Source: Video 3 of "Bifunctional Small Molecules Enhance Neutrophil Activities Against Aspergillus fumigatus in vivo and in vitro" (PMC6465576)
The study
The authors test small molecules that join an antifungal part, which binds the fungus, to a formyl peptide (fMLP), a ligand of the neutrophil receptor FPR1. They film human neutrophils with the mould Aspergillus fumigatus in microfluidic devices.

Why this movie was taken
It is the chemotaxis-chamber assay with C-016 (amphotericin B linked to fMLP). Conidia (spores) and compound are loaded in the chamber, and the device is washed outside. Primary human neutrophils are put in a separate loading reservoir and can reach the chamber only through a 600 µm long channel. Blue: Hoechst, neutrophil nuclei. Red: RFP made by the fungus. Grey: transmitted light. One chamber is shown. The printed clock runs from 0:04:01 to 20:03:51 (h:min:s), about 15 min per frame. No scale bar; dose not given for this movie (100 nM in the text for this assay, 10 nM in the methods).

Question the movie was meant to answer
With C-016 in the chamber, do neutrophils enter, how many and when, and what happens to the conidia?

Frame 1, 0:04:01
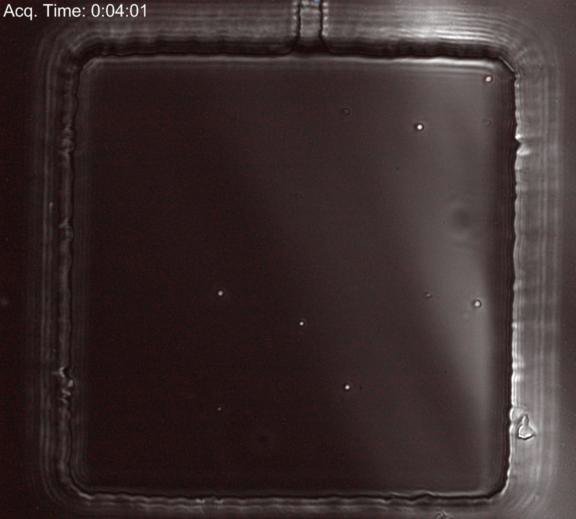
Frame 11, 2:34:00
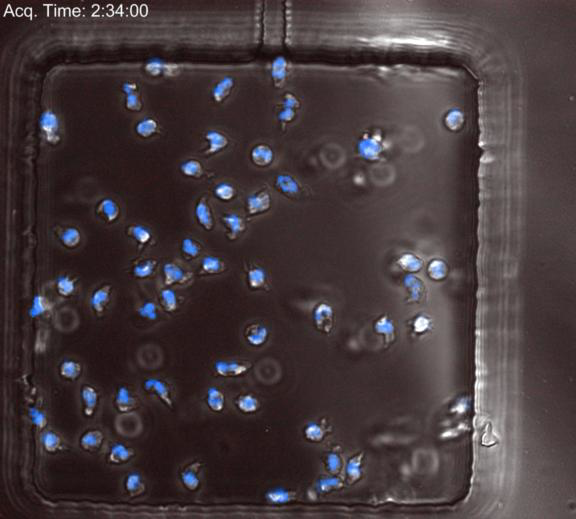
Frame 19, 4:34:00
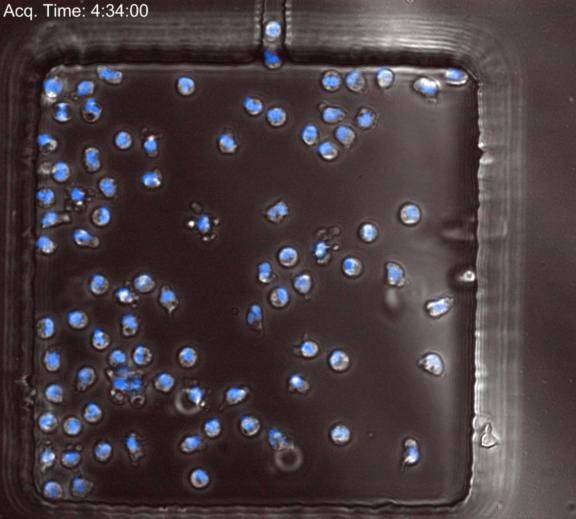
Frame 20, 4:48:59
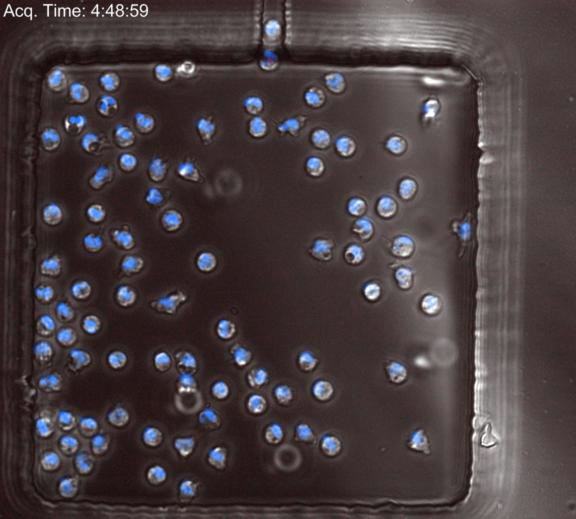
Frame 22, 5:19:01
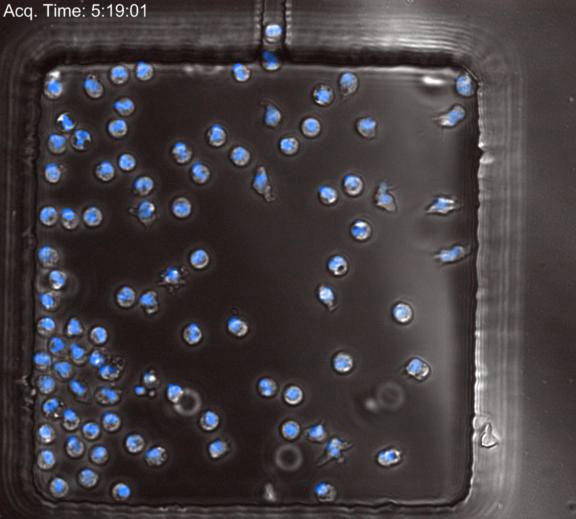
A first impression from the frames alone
One RFP-positive conidium is moved and left free several times before a neutrophil keeps it. Frames: the only clearly RFP-positive spore leaves its corner by 0:34, is free at 0:49, and is free again about seven cell diameters away at 1:04. It touches or sits on neutrophils at 2:04-2:34, is free at 2:49-3:04, and is with a neutrophil at 3:19. RFP-negative spores vanish near neutrophils and are not seen again. Knowledge: conidia are non-motile. Inference: neutrophils carry or push it and let go, or transfer it. The reporter-positive, perhaps more metabolically active, spore may be harder to hold than dormant ones. Moderate confidence that cells move it, low that it is ingested and expelled.

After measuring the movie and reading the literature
Neutrophils seem to carry and drop a spore
In two of two movies with a formyl-peptide antifungal, one red-glowing mould spore moved only after white blood cells arrived and was later found bare again away from where it started, and in one of them it was then clearly taken up a second time.

What could not be tested comes first. The frames are 15 minutes apart and no membrane or outside-only spore label was used, so no pick-up or release is seen happening, ingestion cannot be told from surface dragging, and the individual neutrophils are not known. No scorable case without compound exists.

A resting mould spore cannot move by itself, so where it is found next tells what happened around it. In Movie S3 one spore carries red reporter signal well above white spores in its strong frames, though within noise in frames 8 and 9. It stays within 0.3 px until neutrophils reach it, and five untouched white spores moved 1 px or less over 15-60 minutes. Then it moves 80 px by 0:49, 148 px more by 1:04, and 152 px between 2:04 and 2:49. After cells arrive it is bare in six frames and at a neutrophil in two. The 0:49 site is where a neutrophil sat one frame before. Only one bare-cell-bare cycle is actually seen; the other pick-ups are inferred from distance. Steps of 32 and 48 px occur between bare frames, so loose drift may add to them.

The observation thus holds in part: moved, and left bare at several places, yes; contacts at 2:19-2:34 are candidates only; 'a neutrophil keeps it' is not followed. A pink ungerminated body in a neutrophil from about frame 28 to the end is probably the same spore, but the link is missing.

Movie S2, with another compound, repeats it in its one red spore: with a cell, moved about 120 um, held over an hour, bare for about 105 minutes, taken again, then germinating. It shifted about 17 um between its first two bare frames. In Movie S1, no release could be scored. So the count is two spores, one full cycle each.

Carriage and drop-off by neutrophils, with re-uptake, explains this best (0.85 for at least one event). That red spores are harder to hold has no support: red only makes a spore recognisable.

The source paper's text, Figure 2 and Fig S4 report counts, germination and kept fluorescence, not release; Figure 6 was not opened. The behaviour is in print: zebrafish neutrophils drop A. fumigatus conidia and a second neutrophil takes them up (PMC6746390). What is left is a human-cell instance from two spores. Imaging every 10-30 s with an outside-only stain, beads and a sparse no-compound chamber would settle ingestion, drift and drug effect.

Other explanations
1. Several spores mistaken for one (0.1): one clear red free spore per strong frame and one red object in sampled Movie S2 frames speak against; weak red in frames 8-9 and the gaps speak for.
2. Flow or Brownian drift once knocked loose: 0.3 as a contributor to the 15-48 px steps, which include steps between bare frames in both movies; under 0.05 for the 80-150 px steps. Inference from the known diffusion of a 3 um sphere; no bead control exists.
3. Stage drift: excluded by walls and white spores.
4. Dragging on the surface without ingestion: about 0.5 in the main movie, not excluded.
5. RFP-positive spores are harder to hold: not supported and not testable, one red spore per movie. White spots also lie near cells, one 15 px from the red spore at frame 4, but their histories are unknown.
6. Compound effect: untested; no no-compound case could be scored.

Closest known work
Nearest: PMC6746390 (opened; its S5 Fig and S7 Movie read as text, not viewed). Zebrafish: besides shuttling to macrophages, neutrophils drop A. fumigatus conidia completely, leave, and a second neutrophil takes them up. Same: fungus, cell type, drop-off, re-uptake. Differs: zebrafish, a cell-wall mutant strain in those examples, and proper donor and recipient tracking. Left as new here: human neutrophils with a formyl-peptide antifungal, and one spore (Movie S2) bare for about 105 min between holds that later germinated.
PMC6734394 (opened): mouse neutrophils expel ingested Cryptococcus without lysis, 30 s frames.
PMC3430864 (abstract only): Candida expelled by macrophages. PMC9302974 (abstract only): Cryptococcus expelled and re-taken by macrophages.
PMC13688402, PMC5508861 (opened by keyword): human neutrophils and A. fumigatus, no drop-off in the passages seen.

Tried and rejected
Whole-frame red peak detection failed: colour fringes of blue nuclei outscored the spore; restricting to ring-edged spots away from blue worked only in strong frames. Linking frames 15-27 failed. Hold time of red against white spores was dropped, as white spores are not individually recognisable; 'white spores are never seen again' is untestable for the same reason. Movie S2 clock strips were cropped wrongly, so times come from the sheet.

